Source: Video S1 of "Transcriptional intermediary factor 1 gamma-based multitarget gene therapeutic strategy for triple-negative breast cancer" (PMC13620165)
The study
The authors deliver a codon-optimized human TIF1γ gene (TIF1γ is a transcriptional regulator and E3 ubiquitin ligase) to triple-negative breast cancer cells, patient biopsy tissue and mouse models, and test what it does to the cancer cells and their surroundings.

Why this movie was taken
It is the mock control for live imaging of the cultured human line MDA-MB-231. Cells in six-well plates were transfected with a plasmid encoding only the red fluorescent reporter tdTomato, without TIF1γ; no macrophages were added. Red marks cells expressing the reporter; the grey bright-field image also shows cells without visible red. Single panel, bright-field and red overlaid, labelled "Mock TNBC (tdTomato)". The yellow box marks the representative field used in a figure of the paper. Imaged every 10 min from 24 to 56 h after transfection (32 h). No clock is printed. Scale bar at lower left, marked to 200 µm.

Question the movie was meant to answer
How do the number, shape and red signal of mock-transfected cells behave over this period, as a reference for cells given the TIF1γ plasmid?

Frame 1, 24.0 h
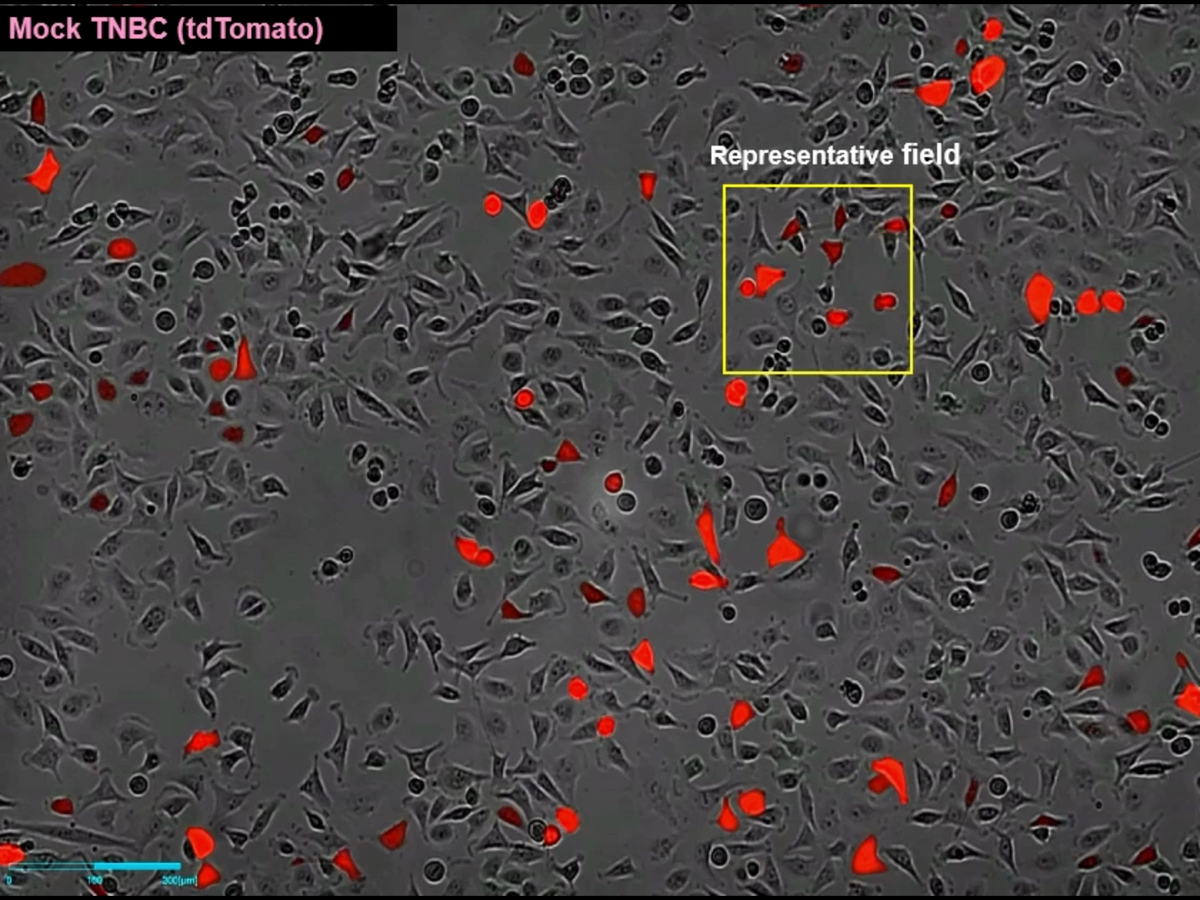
MDA-MB-231 cells are mesenchymal-like breast cancer cells that adhere loosely to one another, crawl singly on the dish and, in healthy culture, divide roughly every day to day and a half. Here they carry only a tdTomato plasmid. The plasmid must enter the nucleus and be transcribed before the protein matures and fills the cell, and because it rarely integrates, division dilutes it. tdTomato is long-lived, so its signal reports accumulated expression rather than momentary promoter activity. Without TIF1γ or macrophages, this culture shows what the cells, the transfection and the reporter do by themselves.

At 24 h the reporter is already on in a minority, roughly several dozen among many hundreds of cells, and ranges from dim to very bright, probably because cells took up different plasmid doses. Most cells, expressing or not, are spread as spindles or polygons with drawn-out processes, the shape of attached, potentially motile cells. The layer is subconfluent, with open substrate left for migration and growth. Many cells are round: the smooth, paired ones could be dividing, while the small, dark, lumpy clusters, some beside the boxed field, look more like dying or poorly attached cells, perhaps from transfection stress. A single frame cannot separate these fates; the following hours should.

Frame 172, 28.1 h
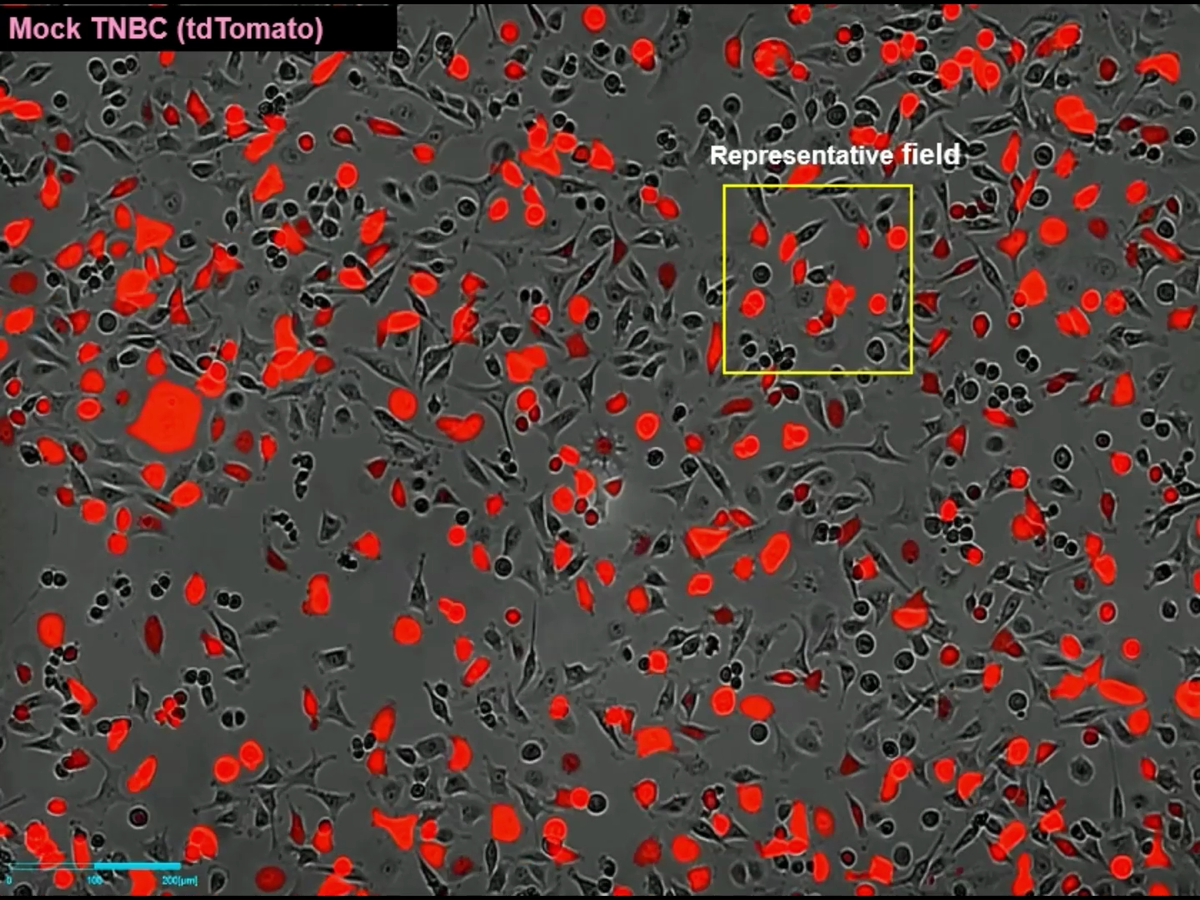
The culture is in a steep wave of reporter onset and, at the same time, a wave of division. Over four hours tdTomato-positive cells rise about fourfold, from roughly 70 to 300. Division cannot explain this, since it would split existing reporter between daughters. Instead, previously dark cells across the whole field appear dim and often brighten within an hour or two, as transcripts accumulate and tdTomato matures. The spread in timing probably reflects when plasmid reached each nucleus, perhaps helped by nuclear-envelope breakdown at mitosis. Saturation hides further brightening in the strongest cells.

At least forty mostly unlabelled cells divide: spread cells round into smooth, bright-rimmed spheres, some with a visible dark plate across the middle as in metaphase, then pinch into two within about 15-45 min. Daughters born before about 25.5 h mostly flatten again within roughly an hour. Several pairs born near 27 h are still round an hour later, so many of the round pairs in the field are recent sisters rather than poorly attached cells.

One positive round cell flattens into a polygon roughly 80 µm across by 28 h, perhaps a polyploid cell.

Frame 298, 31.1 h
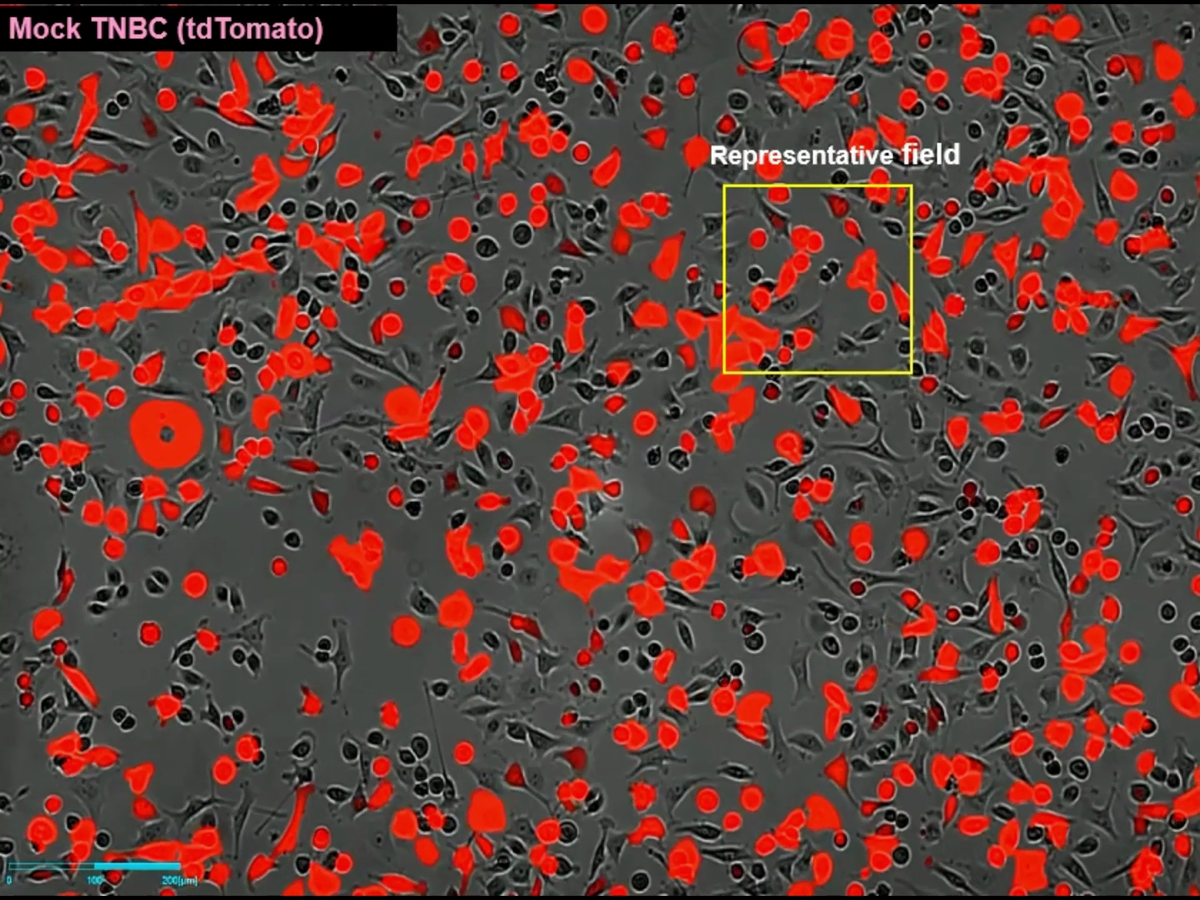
Reporter onset continues more slowly than in the previous interval. tdTomato-positive cells rise by about a third, and many dim cells brighten, as expected from ongoing expression and protein maturation. In the boxed field, an unlabelled pair of touching round cells at the lower left turns positive together: both members are dark at 28.3 h, both dim at 28.5 h and bright by 28.9 h, when one flattens. Sisters that received plasmid when the nuclear envelope opened in a shared mitosis would behave like this, although the division itself is not seen.

Division continues too: dozens of unlabelled or dim cells still round up and split. Some sister pairs born near 27 h stay round for more than two hours, so exit from mitosis is not always followed by prompt re-spreading.

Positive cells form touching patches, notably at the boxed field's lower left, where cells broaden and converge by 30 h. Crawling, spreading and newly lit neighbours can explain this; saturation hides borders, so fusion cannot be judged.

The giant cell withdraws its corners by 29.6 h, becoming a disc still about 80 µm wide. The sharp-edged dark spot at its centre from about 30.2 h is probably a dropout of the signal display, since the nucleus outlined earlier was larger.

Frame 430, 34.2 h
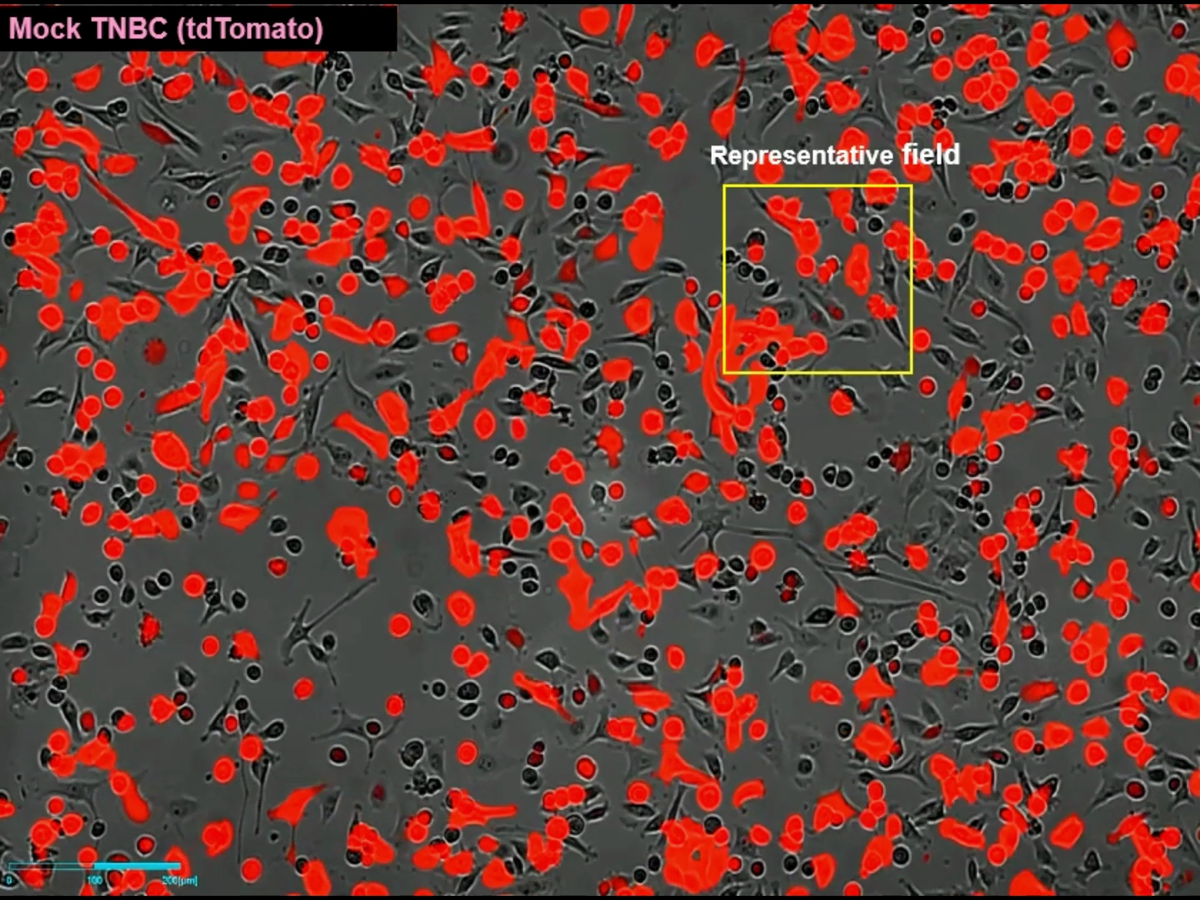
Reporter onset appears to be levelling off: tdTomato-positive cells rise only modestly, while many already positive cells remain saturated. Movement and shape change now stand out. The long positive band on the left opens into separate cells by 34.2 h, arguing against fusion there. The patch at the boxed field's lower left also loosens into curved, elongated cells reaching below it, as expected of weakly adhesive, crawling cells. Unlabelled and dim cells keep dividing, though less often than at the start.

The giant cell draws out of its disc shape at about 32.5 h, then shrinks between 32.8 and 33.3 h to about half its former width, leaving thin retraction fibres behind. A single compact body remains at 34.2 h, so contraction after loss of adhesion fits better than division.

A row of small, unlabelled round cells in the upper left stays round for most of these three hours, longer than mitosis usually takes. Daughters that have not re-spread, stressed cells or poorly attached cells could look like this.

One positive round cell at lower left starts to bulge at about 31.2 h and is lumpy from 31.4 h onward, as in apoptotic blebbing. If so, some loss occurs without TIF1γ.

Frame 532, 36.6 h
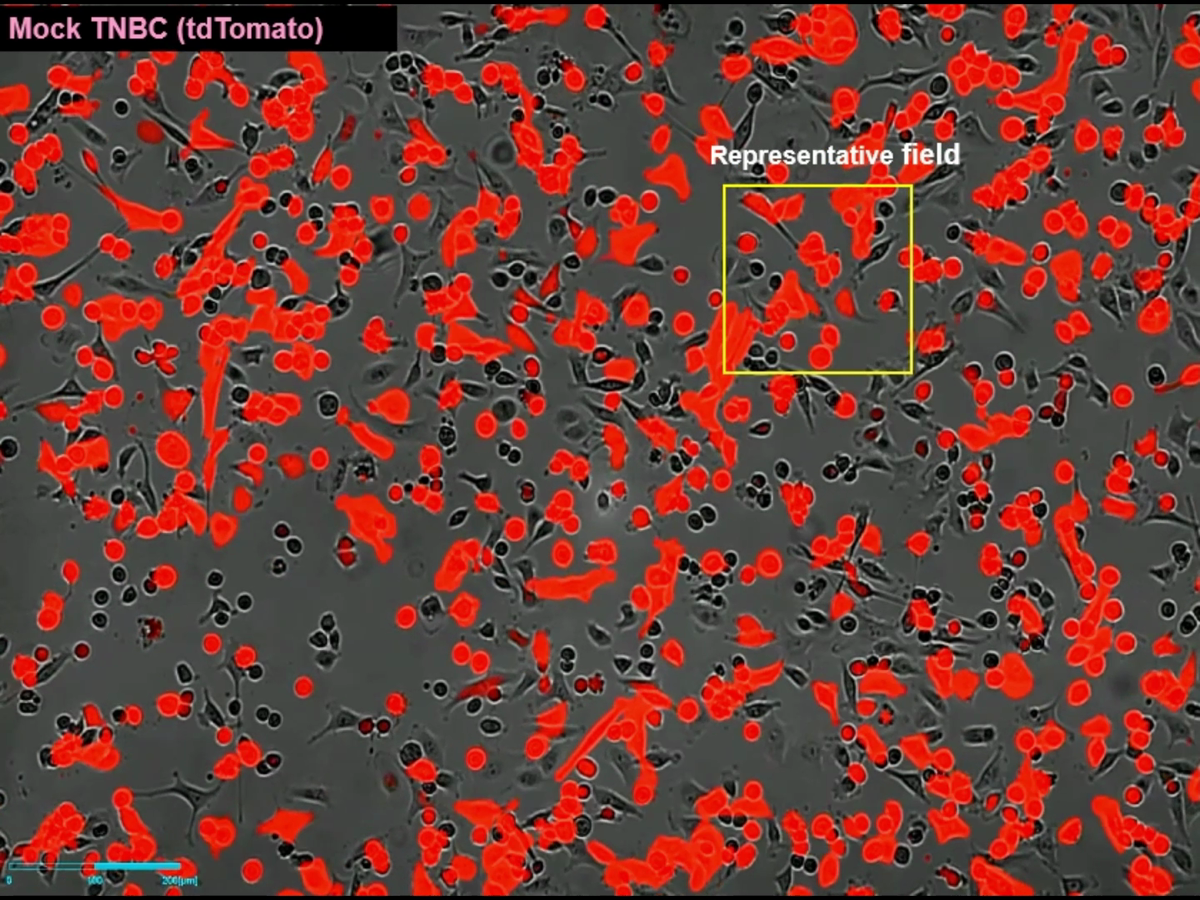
Reporter onset has nearly plateaued, with the number of tdTomato-positive cells changing little overall, so division, death and migration now dominate what can be seen. On the left, a dim, flattened cell stays broad until about 35 h, becomes a spindle, and by 36.2 h has rounded into a smooth, bright-rimmed sphere that holds for about 20 min. By 36.6 h the sphere has split into about four smooth lobes of similar size. That order and pace fit mitosis with more than two spindle poles, a multipolar division; apoptotic fragmentation cannot yet be excluded from these frames alone. MDA-MB-231 cells carry extra centrosomes about 35% of the time (PMC12121739), which makes such divisions plausible without TIF1γ. The brightening during rounding probably reflects existing tdTomato packed into a thicker cell.

The blebbing positive cell at lower left loses about two thirds of its displayed signal between 35.9 and 36.5 h. A stable cytosolic protein lost this fast suggests leakage through a failed membrane, strengthening the case for death and showing that dying cells can leave the positive count.

Other positive cells remain motile: one on the left draws out into a spindle well over 100 µm long, although overlapping neighbours add to its length. Cells at the boxed field's lower left regroup into an elongated bundle.

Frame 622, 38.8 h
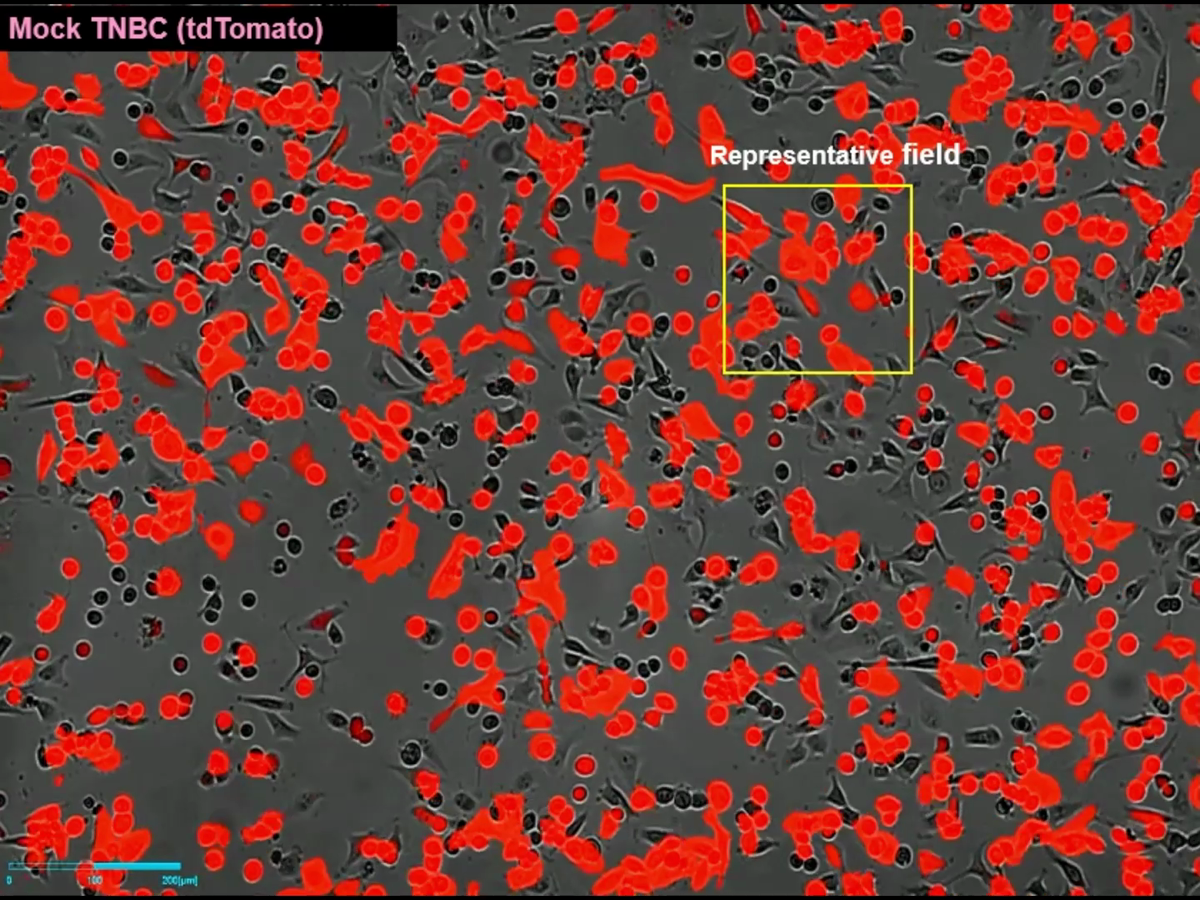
The reporter-positive population is now near steady state, while single cells divide and remodel. The four-lobed cell on the left proves to be alive: its lobes gather by 36.9 h, flatten from 37.0 h, and by 37.5 h at least three separate spread cells lie there, crawling apart by 38.5 h. This is a multipolar division with surviving daughters, not apoptosis. One daughter keeps clear tdTomato signal while the others are almost dark, so cytoplasm was probably shared unequally, although thin spreading also dims them.

The long spindle described earlier on the left shortens between 37.0 and 37.7 h into a broader, triangular form, probably rear release. A large positive polygon left of centre pulls in its corners by 37.3 h, becomes a lobed body, then draws out from 38.0 h. Because it re-extends, this rounding was not death. Another positive cell, just left of the boxed field, stretches to roughly 130 µm.

The blebbed lower-left cell that lost its signal stays dim and in place, as expected of an attached corpse. A large unlabelled cell left of centre keeps a rounded body for the full two hours but puts out a thin sheet at 37.8 and 38.4 h, which favours a weakly spread, living cell over mitotic arrest.

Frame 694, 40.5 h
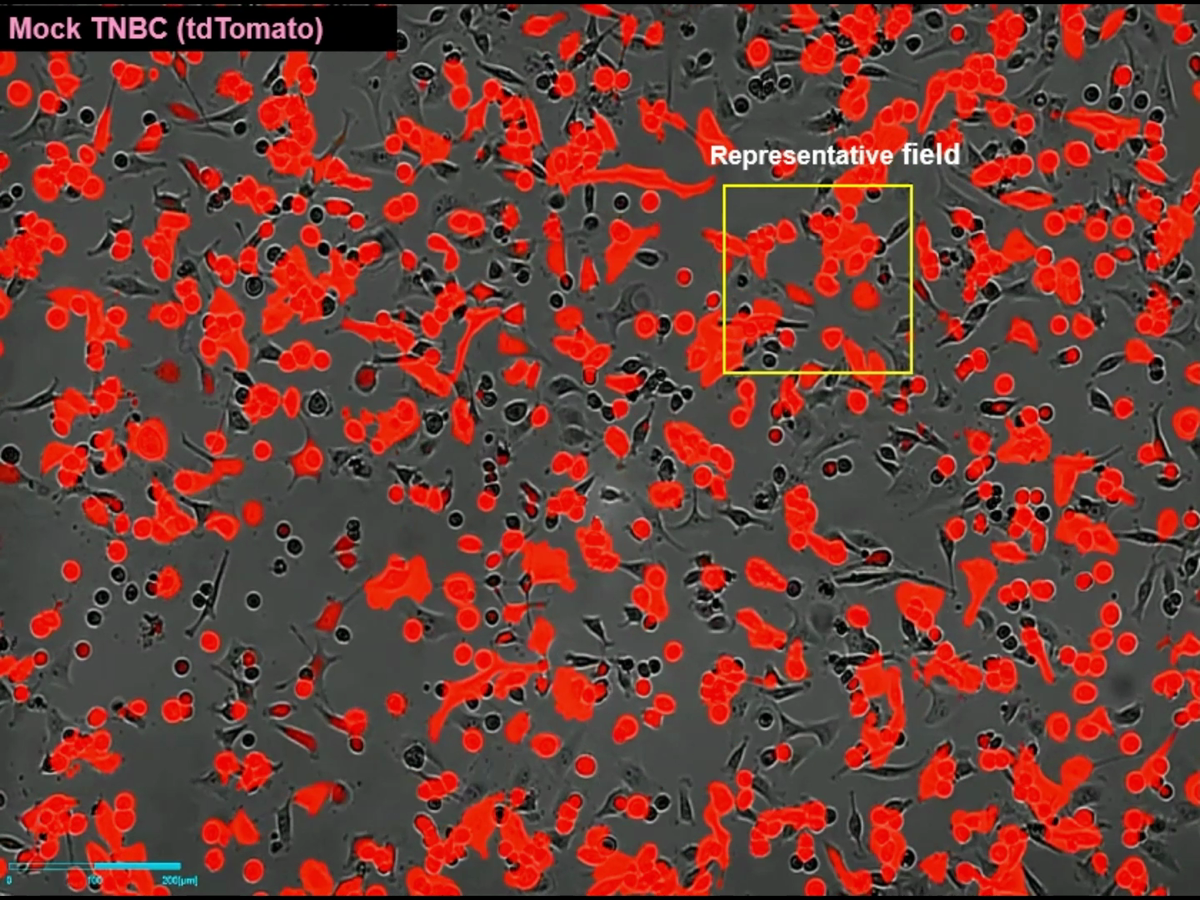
The tdTomato-positive population stays near steady state, with little net change in number, while single cells keep crawling and dividing. Left of centre, a large positive polygon pulls in the tail it held until about 39.8 h as its body shifts, consistent with actomyosin contraction releasing the rear. The long cell beside the boxed field stays extended, so elongated states can last for hours.

North of the polygon, a flat, nearly dark cell shows signal at its centre from about 39.2 h, while still flat, and rounds up only by 40.0-40.2 h. Because the signal came first, late reporter expression is likelier than mere thickening; rounding then concentrates it further. Mitotic entry or contraction could explain the rounding.

An unlabelled, ragged cell nearby becomes a smooth sphere by 39.7 h, holds for about a quarter of an hour, and is a pair by 40.2 h. Ragged retraction, rounding and splitting in that order fit mitosis closely.

The unlabelled cell noted earlier still has a round body after nearly four hours, but a thin sheet extends from it at 39.0-39.6 h and again around 40.2 h, so it remains attached and active rather than arrested in mitosis.

